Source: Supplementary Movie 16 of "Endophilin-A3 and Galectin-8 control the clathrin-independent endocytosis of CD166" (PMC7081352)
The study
The authors study how the cell-surface adhesion protein CD166 (ALCAM) is taken into cells, whether the BAR domain protein endophilin-A3 (endoA3) has a part in it, and whether this matters for cancer cell adhesion and migration.

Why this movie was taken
It is one of several wound-healing assays in different cell lines. The cells are SUM159 human breast carcinoma cells, a genome-edited clone carrying AP2-GFP, reported to express CD166 but not endoA3. Cells were treated with siRNA, grown to confluency in silicone inserts, and the insert was removed to leave a cell-free gap. Four labelled panels: siCtrl (negative control, top left), siEndoA3 (top right), siCD166 (bottom left), siCD166-siEndoA3 (both, bottom right). Bright-field, 10x objective; no fluorescence is shown. One image every 10 min; the printed clock runs from 00:00 to 18:00 (h:min). Scale bar 100 µm. The same panel labels could fit the movies of other lines; the line is taken from the movie number.

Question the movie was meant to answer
How do cells at the gap behave over time under each siRNA treatment, and does gap closure differ between treatments?

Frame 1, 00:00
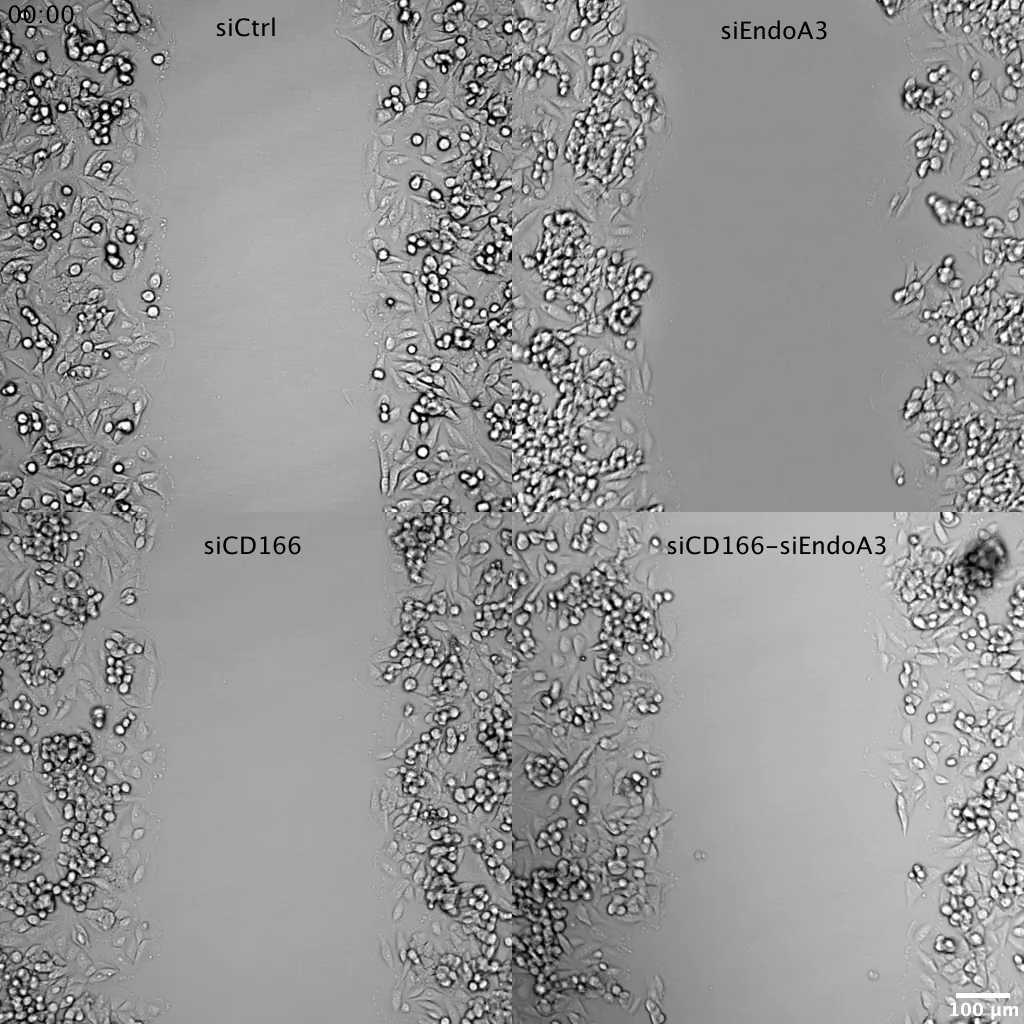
SUM159 is a mesenchymal-like breast carcinoma line whose cells are expected to enter free space mainly as loosely coupled, crawling individuals. Typically, losing neighbours on one side lets Rac- and actin-driven lamellipodia extend into the gap, while integrins grip the substrate and myosin pulls the rear forward. CD166 binds CD166 on neighbouring cells (and CD6 on T cells), so its surface level, set partly by endocytosis, could tune how firmly cells hold together and how readily they leave. EndoA3 is proposed to drive that uptake, but this line reportedly lacks it, so siEndoA3 serves largely as a specificity test, and siCD166 asks whether the adhesion protein itself matters. Knockdown cannot be judged from bright-field.

The insert has just been removed, and migration has not visibly begun: all four gaps are essentially empty, with fairly straight margins that still follow the insert wall. Flat, spindle-shaped or polygonal cells form the attached layer. Rounded, refractile cells sit among or on them, probably poorly spread, mitotic or dying; they gather in large clumps in the three knockdown panels, especially siEndoA3, and are more scattered in siCtrl. The starting gaps are unequal: siCtrl is the narrowest at roughly 370 µm, siCD166 and siCD166-siEndoA3 are about 400 µm, and siEndoA3, whose right margin is patchy, is about 430 µm. Closure must therefore be judged by distance advanced as well as by remaining width.

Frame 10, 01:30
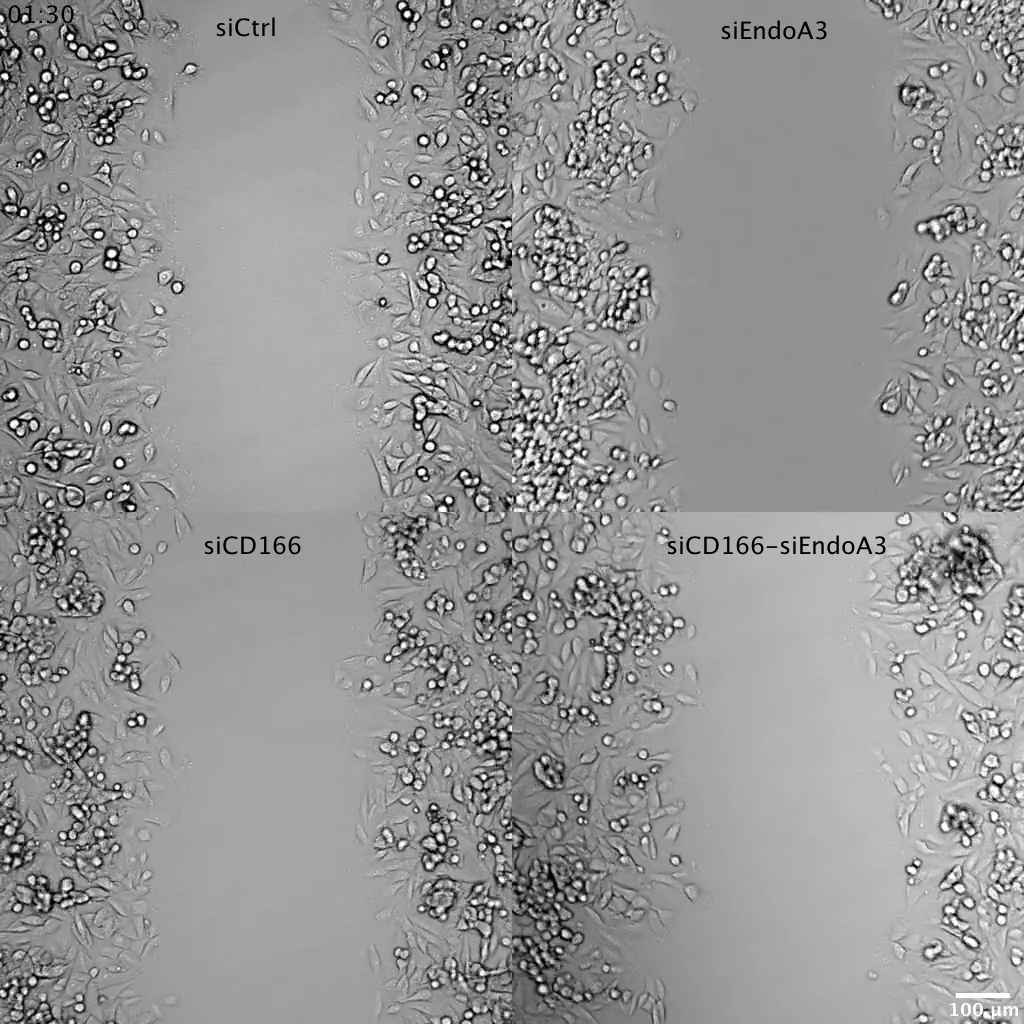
Migration has started in all four conditions. The typical front has moved only about 10 to 25 µm past the old insert line on each side, but the leading cells are already roughly 40 to 80 µm out, so the straight margins have become ragged. Cells lead singly or in loose groups, many elongated toward the open space with thin flat fronts, as in the right margin beneath the large aggregate of siCD166-siEndoA3. This supports loosely coupled crawling; the fronts are probably Rac-driven lamellipodia pulling on new integrin adhesions. Division is unlikely to explain so quick an advance.

Some rounded clumps are loosening: the dense aggregate in siCD166-siEndoA3 broadens, and clumps in siCD166 partly break up. At least some of these cells are therefore probably alive and rearranging or spreading, rather than dying. A few rounded cells move outward with the margin in siCtrl, either crawling or riding on flat neighbours.

No treatment clearly leads yet. Local differences along each margin are as large as those between panels, so neither knockdown visibly prevents cells from starting to migrate.

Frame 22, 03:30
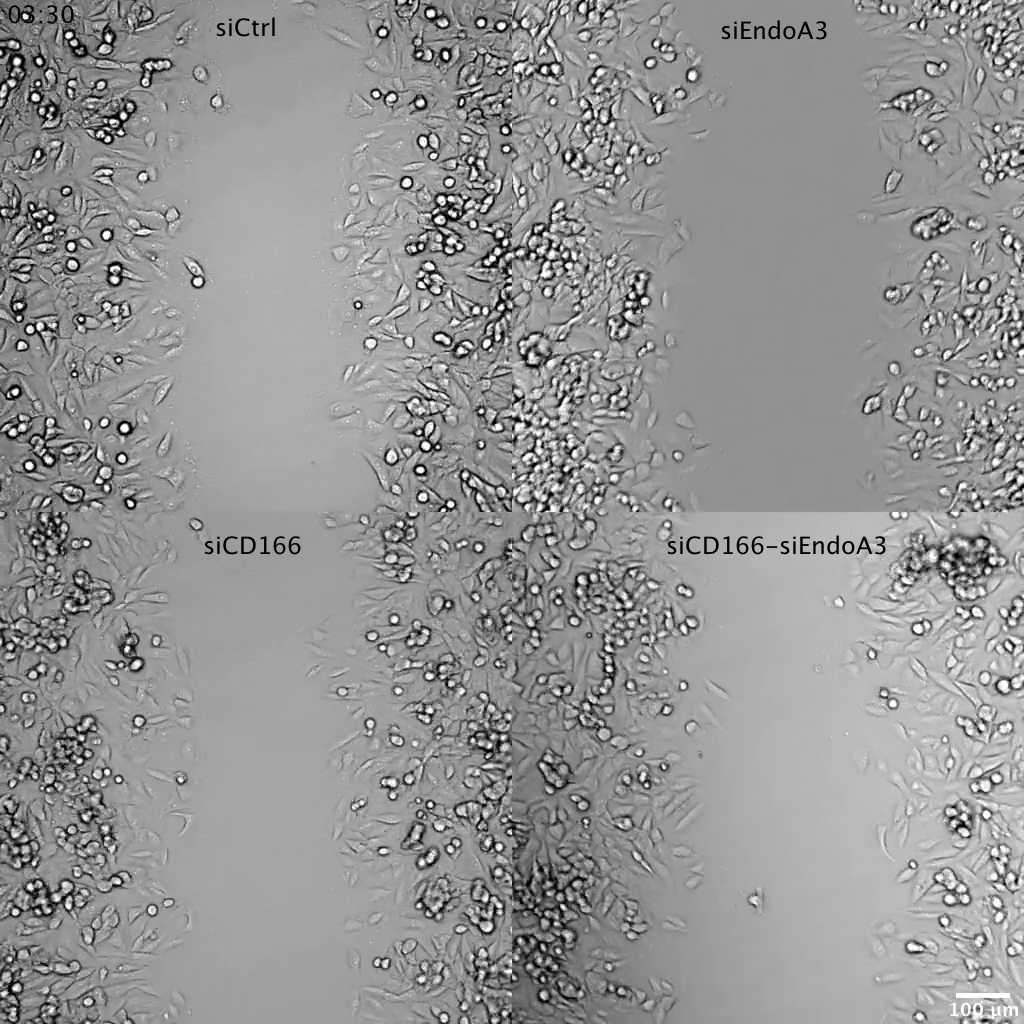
The cells now advance steadily in all four conditions, about 25 to 50 µm per side in two hours, and still mostly as individuals. In siCD166-siEndoA3 one cell leaves the left margin altogether and crosses roughly 120 µm of bare substrate, about 1 µm/min. It outpaces the margin, so it does not need neighbours to keep moving, although loss of CD166 cannot be credited from a single cell. Along the siCD166 left margin, some leaders take a crescent shape facing the gap, consistent with a broad actin-driven lamellipodium.

In siCtrl, a rounded cell stays attached to an elongated partner as both move outward, which favours riding on a flat neighbour over independent crawling. Clumps do not simply disperse: the large siCD166-siEndoA3 aggregate persists, and a compact ball forms within the left siEndoA3 layer.

The siCD166 margins may be slightly ahead, but irregular edges and unequal starting gaps make this tentative. SiEndoA3 keeps the widest gap, yet it also began wider than siCtrl.

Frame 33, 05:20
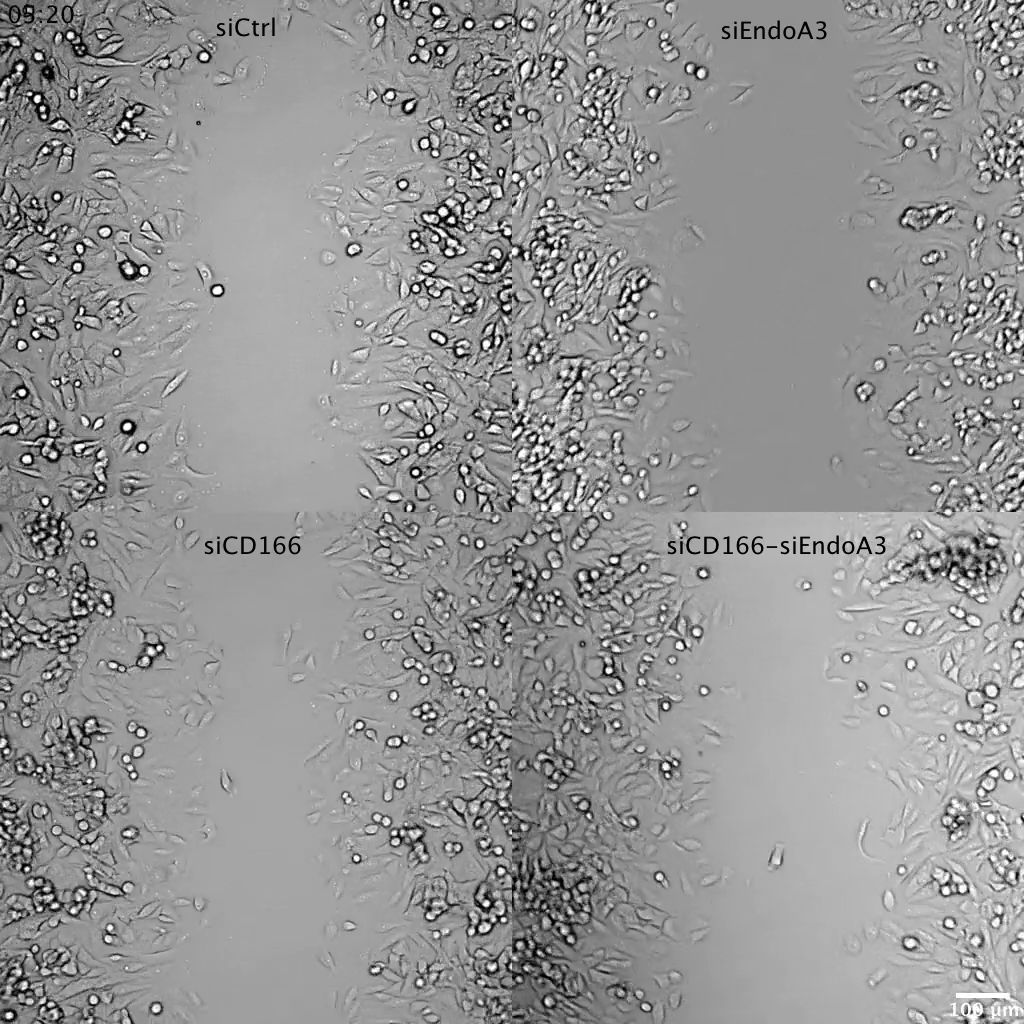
The cells keep closing all four gaps by loosely coupled crawling, and direction now separates individuals as much as speed does. The lone siCD166-siEndoA3 cell stays motile, about 90 µm net in 110 min, but moves mostly along the gap and only about 40 µm across it. It probably lacks the steering that crowded neighbours give margin cells by blocking protrusion behind them. On the right margin opposite, a crescent-shaped leader keeps its convex side toward the gap as it advances, as expected of a polarised lamellipodium.

SiCD166 leaders scatter ahead of both margins, leaving its gap probably the narrowest, roughly 200 µm, although it began wider than siCtrl. Single cells also lead in siEndoA3, however, so scattering is not specific to CD166 loss. SiEndoA3 keeps the widest gap, but its two fronts together have covered about 130 µm, as much as in siCtrl, so its cells are not slower.

The compact siEndoA3 ball has loosened and nearby cells look more elongated, so that clustering was temporary. In siCtrl, a cell near the right margin has been round since 04:50, probably in mitosis. The rounded siCtrl cell that had been riding on a flat partner has come away from it and sits slightly farther into the gap, so it can shift without being carried, by weak crawling or passive drift.

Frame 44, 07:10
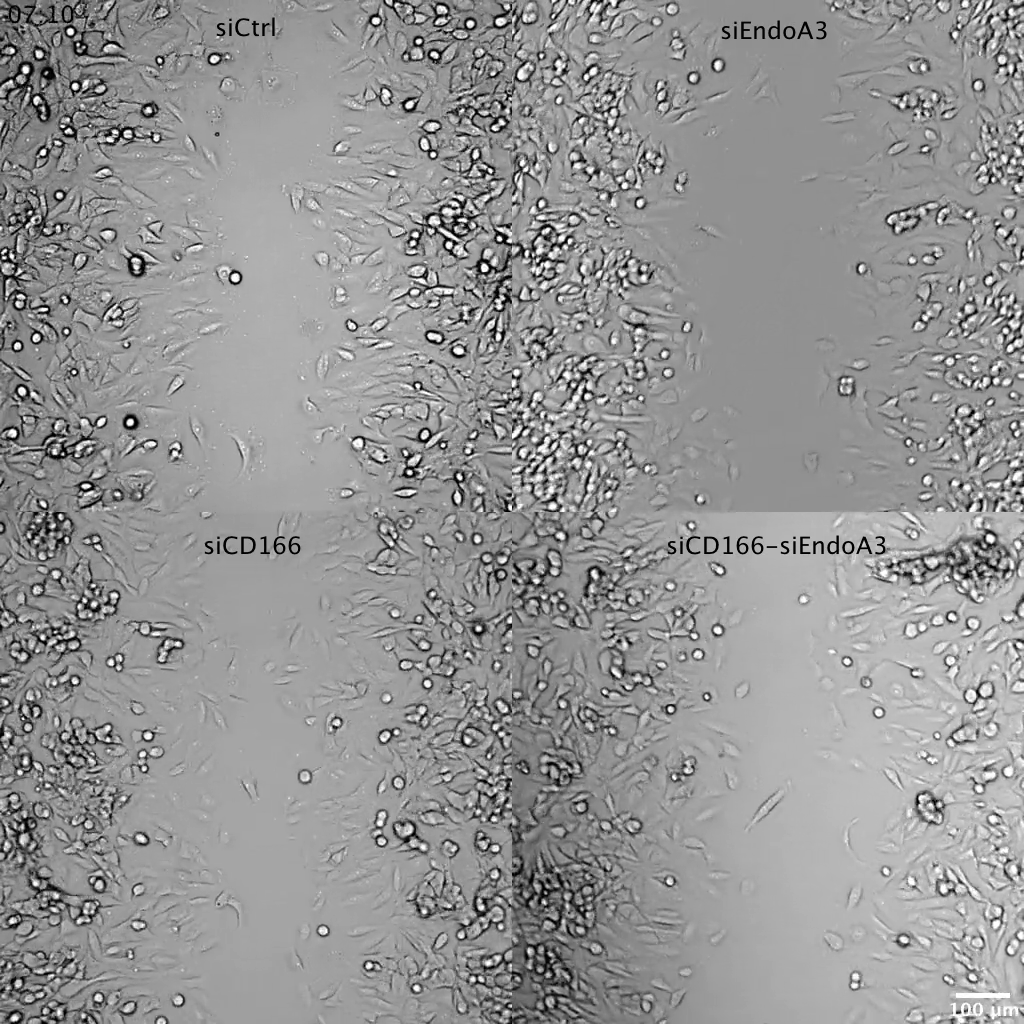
The cells are still closing all four gaps by crawling, moving roughly 25 to 50 µm per side over this interval, and the first clear divisions appear at the margins. Near the right siCtrl margin, the cell that rounded earlier splits into a tight pair at 05:30 and the pair re-spreads by about 07:00; a second cell rounds at 06:00 and is a pair by 06:30. A flat cell behind the left siCtrl front rounds at 06:20 and splits into two blebbing cells at 07:00, and a round cell in the right siCD166-siEndoA3 layer is likewise a blebbing pair by 07:10. Rounding for 30 to 40 min followed by splitting fits mitosis and cytokinesis, so division already adds some cells, though far too few to drive the advance.

Single leaders now also leave the siCtrl left margin, one as a broad, flattened cell well ahead of its neighbours, so detachment occurs without any knockdown and is probably the normal habit of this line. The lone siCD166-siEndoA3 cell stretches out, shortens into a compact body, then re-extends in a new direction, probably through alternating protrusion and myosin-driven rear retraction; it covers about 90 µm along the gap but makes no progress across it.

In the same panel a compact clump travels about 50 µm toward the gap as one unit, probably carried by the flat layer. If CD166 is depleted there, other adhesions hold it together. Leaders from both siCD166 margins now nearly meet in places. SiEndoA3 remains widest, yet has closed as much distance as siCtrl.

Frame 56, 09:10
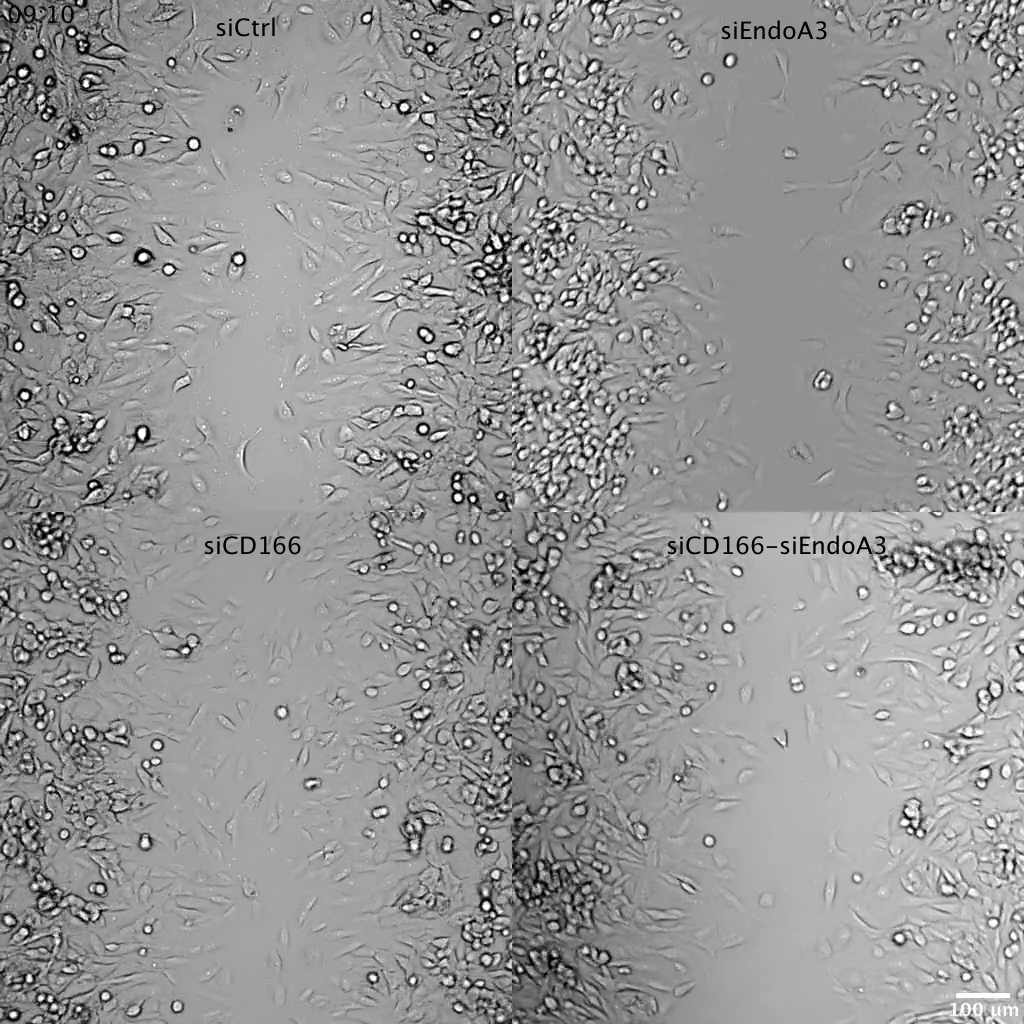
The cells keep crawling in all four conditions, and in siCD166 the opposing fronts are now merging. Spindle-shaped leaders from both sides intermingle across much of that gap instead of halting along a seam, as expected of weakly coupled cells. Wherever CD166 is effectively depleted, it is not needed for crossing.

In siCtrl, the flattened leader ahead of the left margin advances slightly, shrinks to a compact shape, then spreads into a crescent whose convex side faces back toward its own margin. It has probably lost its front lamellipodium and built another on the opposite side, leaving almost no net progress. The rounded cell is again in contact with its flat partner and gains little ground, while the free stretch in siCtrl narrows to roughly 75–135 µm. Behind it, the daughters that split at 07:00 have re-spread by about 08:30, which completes that division.

SiEndoA3 stays widest overall, at about 230 µm in the middle, but its cells are not stalled: single cells have entered the gap, a compact cluster of about four rounded cells moves about 45 µm inward, and the fronts have covered as much ground as those of siCtrl. The double-knockdown gap closes unevenly, about 100 µm wide in its upper part but still about 250 µm at the bottom. Its lone cell runs about 130 µm farther along the gap and only about 35 µm across it, again without sustained progress toward the far side.

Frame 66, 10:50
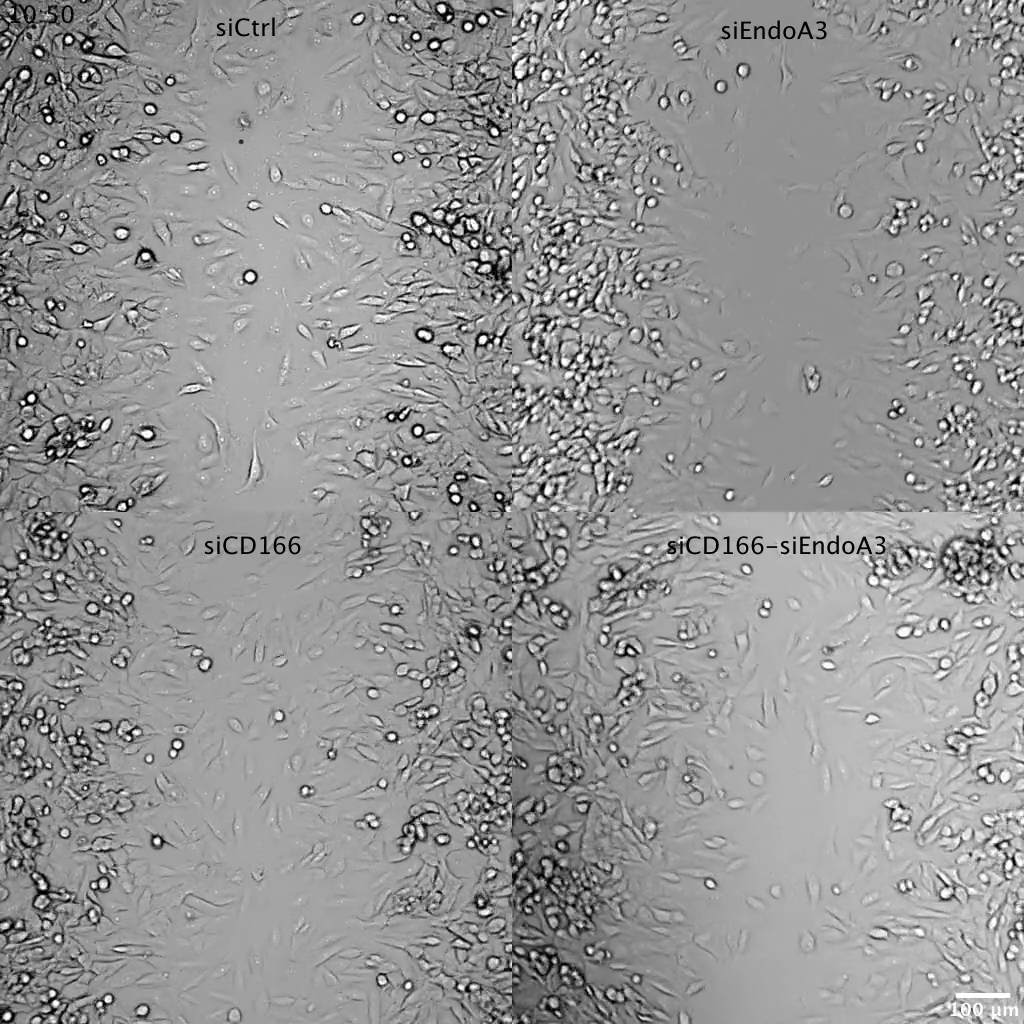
The cells are shifting from crossing open substrate to mixing with the opposite side. The siCD166 gap is now largely colonised, though still sparse. Several spindles at its midline lie along the gap, perhaps because contact inhibition blocks protrusion toward oncoming cells. SiCtrl leaders also meet in the upper gap and the double-knockdown fronts bridge theirs, so intermixing needs neither knockdown; the double-knockdown lower gap stays about 190 µm wide. SiEndoA3 still has roughly 150–160 µm open in mid-gap, but its fronts have by now covered about as much distance as those of siCtrl, so its open strip reflects its wider start rather than slower crawling.

Division continues beside the gap: near the left margin of siCD166-siEndoA3, a cell that had been round since 08:30 splits into two by 09:40, and the daughters flatten side by side by 10:50, as expected of cytokinesis followed by integrin re-adhesion.

The siCtrl cell that reversed has turned again: a broad front now points along the gap with a long tail behind, so protrusion has relocated while rear release probably lags. It gains little distance.

The large siCD166-siEndoA3 aggregate contracts from a band into a compact ball, leaving a smaller group nearer the gap. Its earlier broadening was therefore reversible, and cohesion, probably with actomyosin tension, persists despite CD166 siRNA.

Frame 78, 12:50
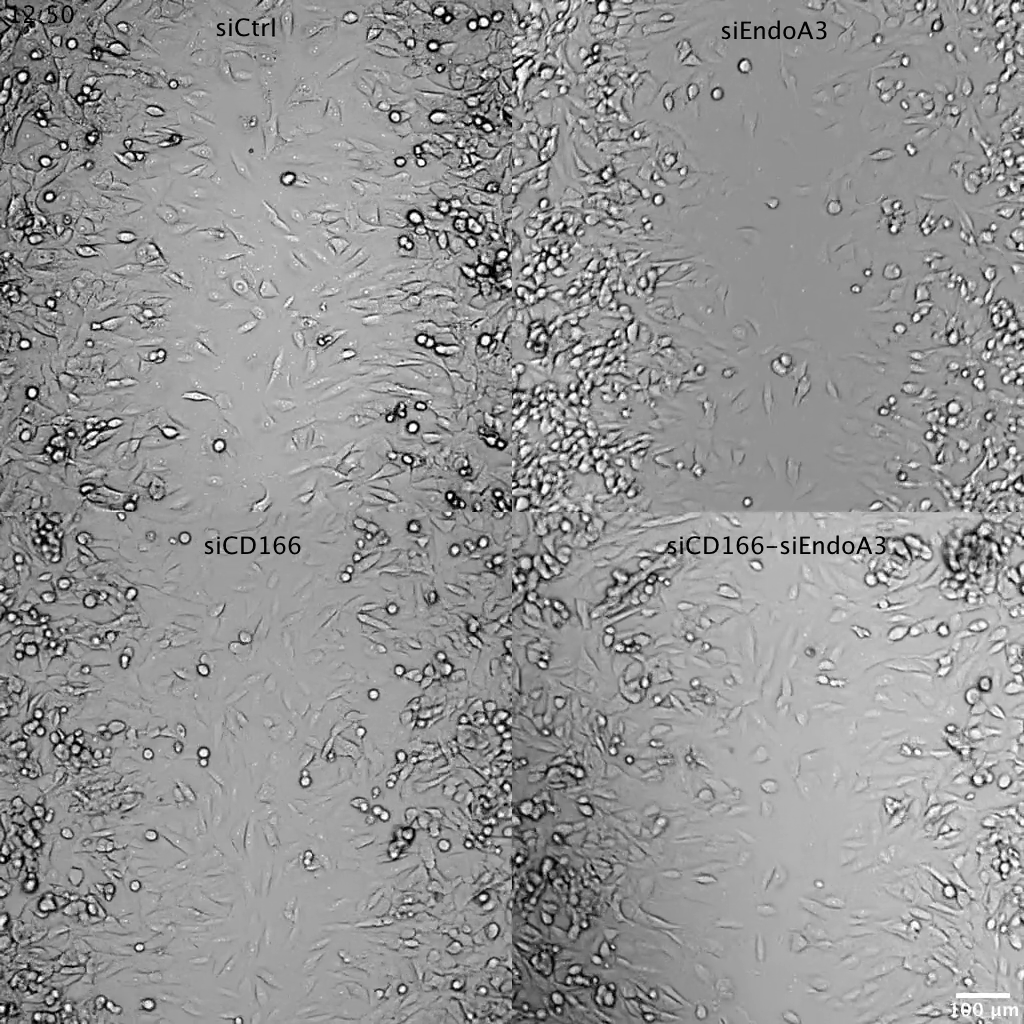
Cells in the gap now switch between flat and rounded states, and only some of the rounding is division. In siEndoA3, a cell within the gap rounds at about 12:00 and becomes a tight pair by 12:50, as expected of mitosis and cytokinesis, so these cells both migrate and proliferate. In siCtrl, by contrast, the rounded cell that has accompanied a flat partner since 00:00 finally flattens between 12:20 and 12:50, leaving two flat neighbours that are simply the two old partners. No dividing pair is seen, so a cell can stay round for about 12 h and still be alive and able to rebuild adhesions.

Two flat siCtrl gap cells round up, one by 11:10 and one by 11:40. Both have probably disassembled focal adhesions, pausing their crawling. The lower one looks two-lobed at 12:10 but round again by 12:40, so division there is possible but not clear; the upper one simply stays round.

The siCtrl cell with the trailing tail finally retracts it, but then reshapes repeatedly and gains only about 65 µm along the gap, so rear release alone does not restore persistence.

SiCD166 cells now fill most of their gap, with many midline spindles still aligned along it. SiCtrl has little open space left, while the lower double-knockdown gap remains sparse. SiEndoA3 cells keep entering but leave the clearest bare strip, and their small rounded cluster loosens as its cells elongate.

